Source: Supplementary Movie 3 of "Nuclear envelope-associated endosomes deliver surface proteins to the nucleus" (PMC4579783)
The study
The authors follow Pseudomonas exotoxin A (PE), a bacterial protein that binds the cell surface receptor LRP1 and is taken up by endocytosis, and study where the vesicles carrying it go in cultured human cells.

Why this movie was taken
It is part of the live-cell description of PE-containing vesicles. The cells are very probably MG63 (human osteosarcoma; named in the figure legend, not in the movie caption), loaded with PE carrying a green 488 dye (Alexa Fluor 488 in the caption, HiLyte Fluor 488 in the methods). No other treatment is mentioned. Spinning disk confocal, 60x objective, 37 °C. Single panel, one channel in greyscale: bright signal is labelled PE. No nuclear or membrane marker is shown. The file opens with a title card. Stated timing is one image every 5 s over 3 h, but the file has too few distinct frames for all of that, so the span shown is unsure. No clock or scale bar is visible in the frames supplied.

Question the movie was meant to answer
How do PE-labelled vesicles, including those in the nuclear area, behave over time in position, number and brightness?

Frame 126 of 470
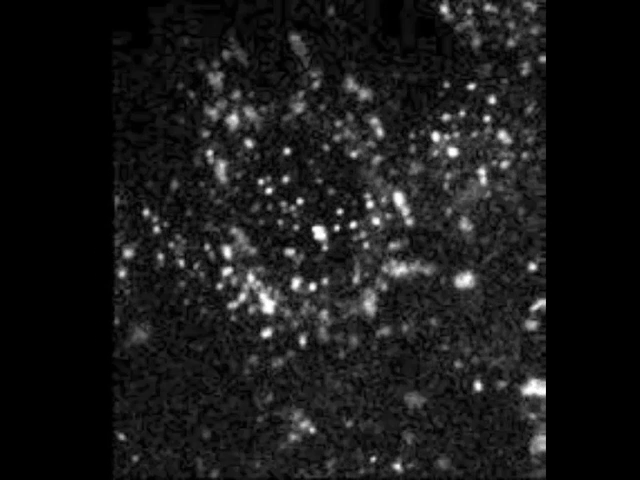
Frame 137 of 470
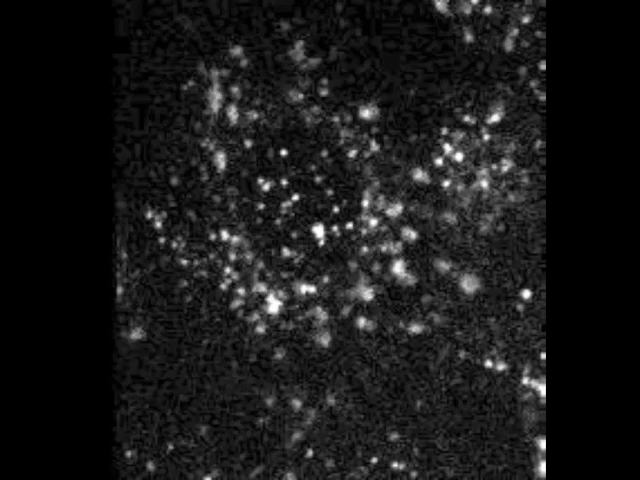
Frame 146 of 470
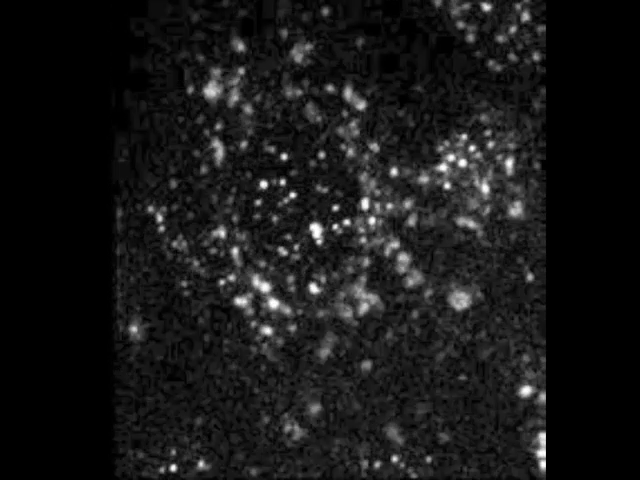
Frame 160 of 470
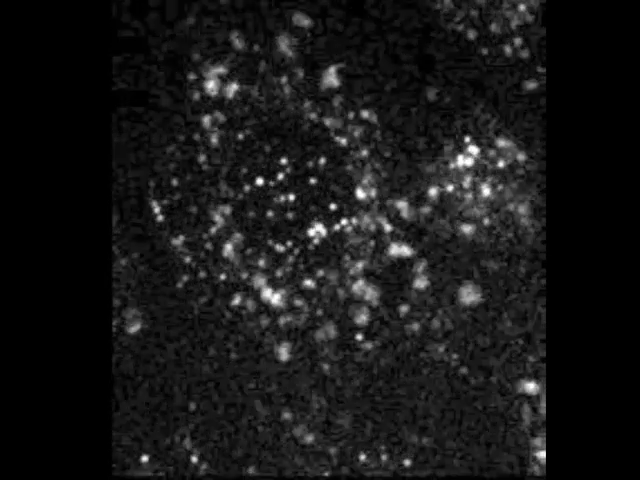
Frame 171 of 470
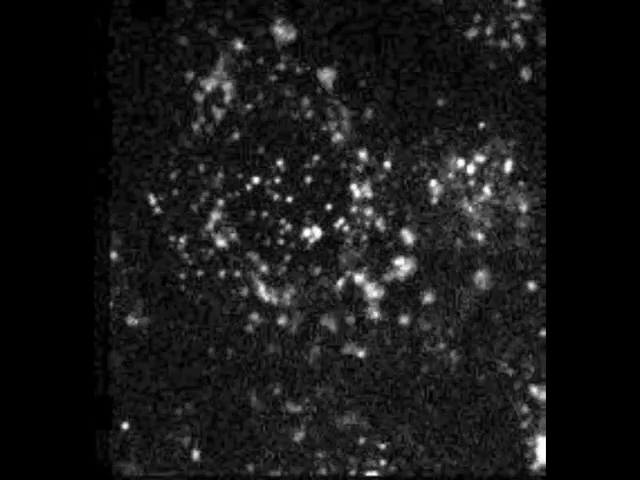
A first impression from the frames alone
Nuclear-area endosomes hold a nearly straight line from the central body to the nuclear edge and exchange material or vesicles along it. Seen: around frames 125-166 the central body and about three small spots lie almost in a straight row toward the nuclear edge. The row tightens into one bright spot around 185, and near 197 a bar from the central body points along the same line to that spot before becoming a separate vesicle. Inference: one lasting linear structure, such as a microtubule passing over or under the nucleus or a groove in the envelope, may guide these endosomes. Confinement would then be one-dimensional along a track rather than fixed tethering at a point, which would raise encounter rates and favour docking. Chance alignment is possible with so few spots.

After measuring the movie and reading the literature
A row of toxin vesicles is probably chance
In one cell, a few toxin-filled vesicles over the nucleus line up for a while and the largest cluster pushes out an arm that nearly reaches its neighbour, but the row is no straighter than chance allows, other arms point elsewhere, and no transfer of toxin to the neighbour could be measured.

No cytoskeleton, lamina or membrane was labelled and no drug was used, so the proposed fibre or groove could not be tested directly. What follows is one row and one bright body in one nucleus.

Endosomes carrying a labelled toxin sit over the nucleus and barely move. The first reader saw some in a straight row from a bright central body to the nuclear edge, and proposed a lasting guide along which they exchange material.

Part of this is in the pixels. At frames 125-157 the body, two small spots and an edge spot lie close to one line. The nearer spot then drifts to the next and is unresolved from it by 172. Later the body sends out a lobe that stretches nearly to that spot at 190, shrinks to a satellite and rejoins the body at 214-216. It ends by returning.

The lasting line is not supported. Spots on the best ray match randomised angles in 8 of 8 frames; the test finds every injected five-spot row but is weak for three or four. Three of 140 triples here are as straight. Excess alignment appears at 3 of 88 origins in Movie 4 and 2 of 72 in Movie 2, as chance predicts. The outer spot moves more across the line than along it. The inner spot counts against me: its frame-to-frame anisotropy is the highest of 19, though at longer lag it stays within the isotropic range and below a simulated track. The body's lobes point several ways and match the row only around frames 180-213.

Exchange is unsupported too. When the lobe left, the body lost about what the lobe gained, so a transfer can be detected; across the contact neither satellite nor edge spot changed beyond noise. A small transfer is not excluded, and the body is partly saturated.

I conclude (about 75%) that the row is chance, next to a lobed or clustered body that rearranges reversibly. A brief motor pull on one arm remains possible.

The source paper shows this arm, unmarked, in the Fig. 3e panels that illustrate a different merger. Supplementary Fig. 3 plots steps down as well as up in single-vesicle brightness, without cause. Neither paper nor the review passages read describe the row or the return. Reversible endosome contact is known, as kiss-and-run on sorting endosomes. What remains is small: one body parted and rejoined, twice clearly and once weakly, a hint that becoming indistinguishable may not prove lasting fusion.

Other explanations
1. Lasting linear guide (microtubule or groove) with 1-D confinement: about 8%. For: row at 125-157, B's drift, arm at 188-191 in nearly the same direction. Against: C moves more across the line than along it, B lies within the isotropic range at lag 5 and below the simulated track, the line turns, later arms point elsewhere. No fibre or fold was imaged.

2. Brief motor pull on one arm, no lasting track: about 15%, compatible with the lobed-body half of the best explanation. For: the arm thins, straightens, retracts. Against: nothing measured separates it from passive swinging.

3. Toxin passes between body and edge spot at 190-191 (above about 10% of the satellite): about 5%. For: near contact. Against: flat intensities. Transfer of a whole vesicle from body to C is not shown: B was already separate by frame 117.

4. Artefact: about 2%. No repeats in the live part, smooth drift, arm seen in more than 10 successive frames and also in the paper's own Fig. 3e.

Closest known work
Nearest: PMC4579783 (source, opened): same nucleus, merging, low motility, arm visible unmarked in Fig. 3e.

PMC6721735 (authors' review, passages opened): linear transit over the nucleus then stopping, suggested to be microtubule transport giving way to docking; merging after hovering; detachment from the envelope not observed. No row or returning arm in the passages read.

PMC9359993 (passages opened): Rab5 and Rab11 vesicles kiss-and-run on SNX1 endosomes, in seconds. Same kind (reversible contact), different place, markers and time scale.

PMC3091875 and PMC5362417 (abstract openings only): fission of tubular endosomes; late endosomes in envelope invaginations.

Left as new: only that parts of one bright body over the nucleus visibly part and rejoin over tens of frames.

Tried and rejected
Lasting track: ray counts with injected-row control, triple straightness, displacement anisotropy with simulated controls, ray counts in Movies 2 and 4. Exchange at contact: intensity bookkeeping. Splices: frame differences. Drift: removed. Movie 4 track-based triples failed for too few tracks, replaced by ray counts. Kymograph and edge tracker lose the edge spot after about 198 and were not used there. Automatic separation score is contaminated by neighbours; the count rests on the images.

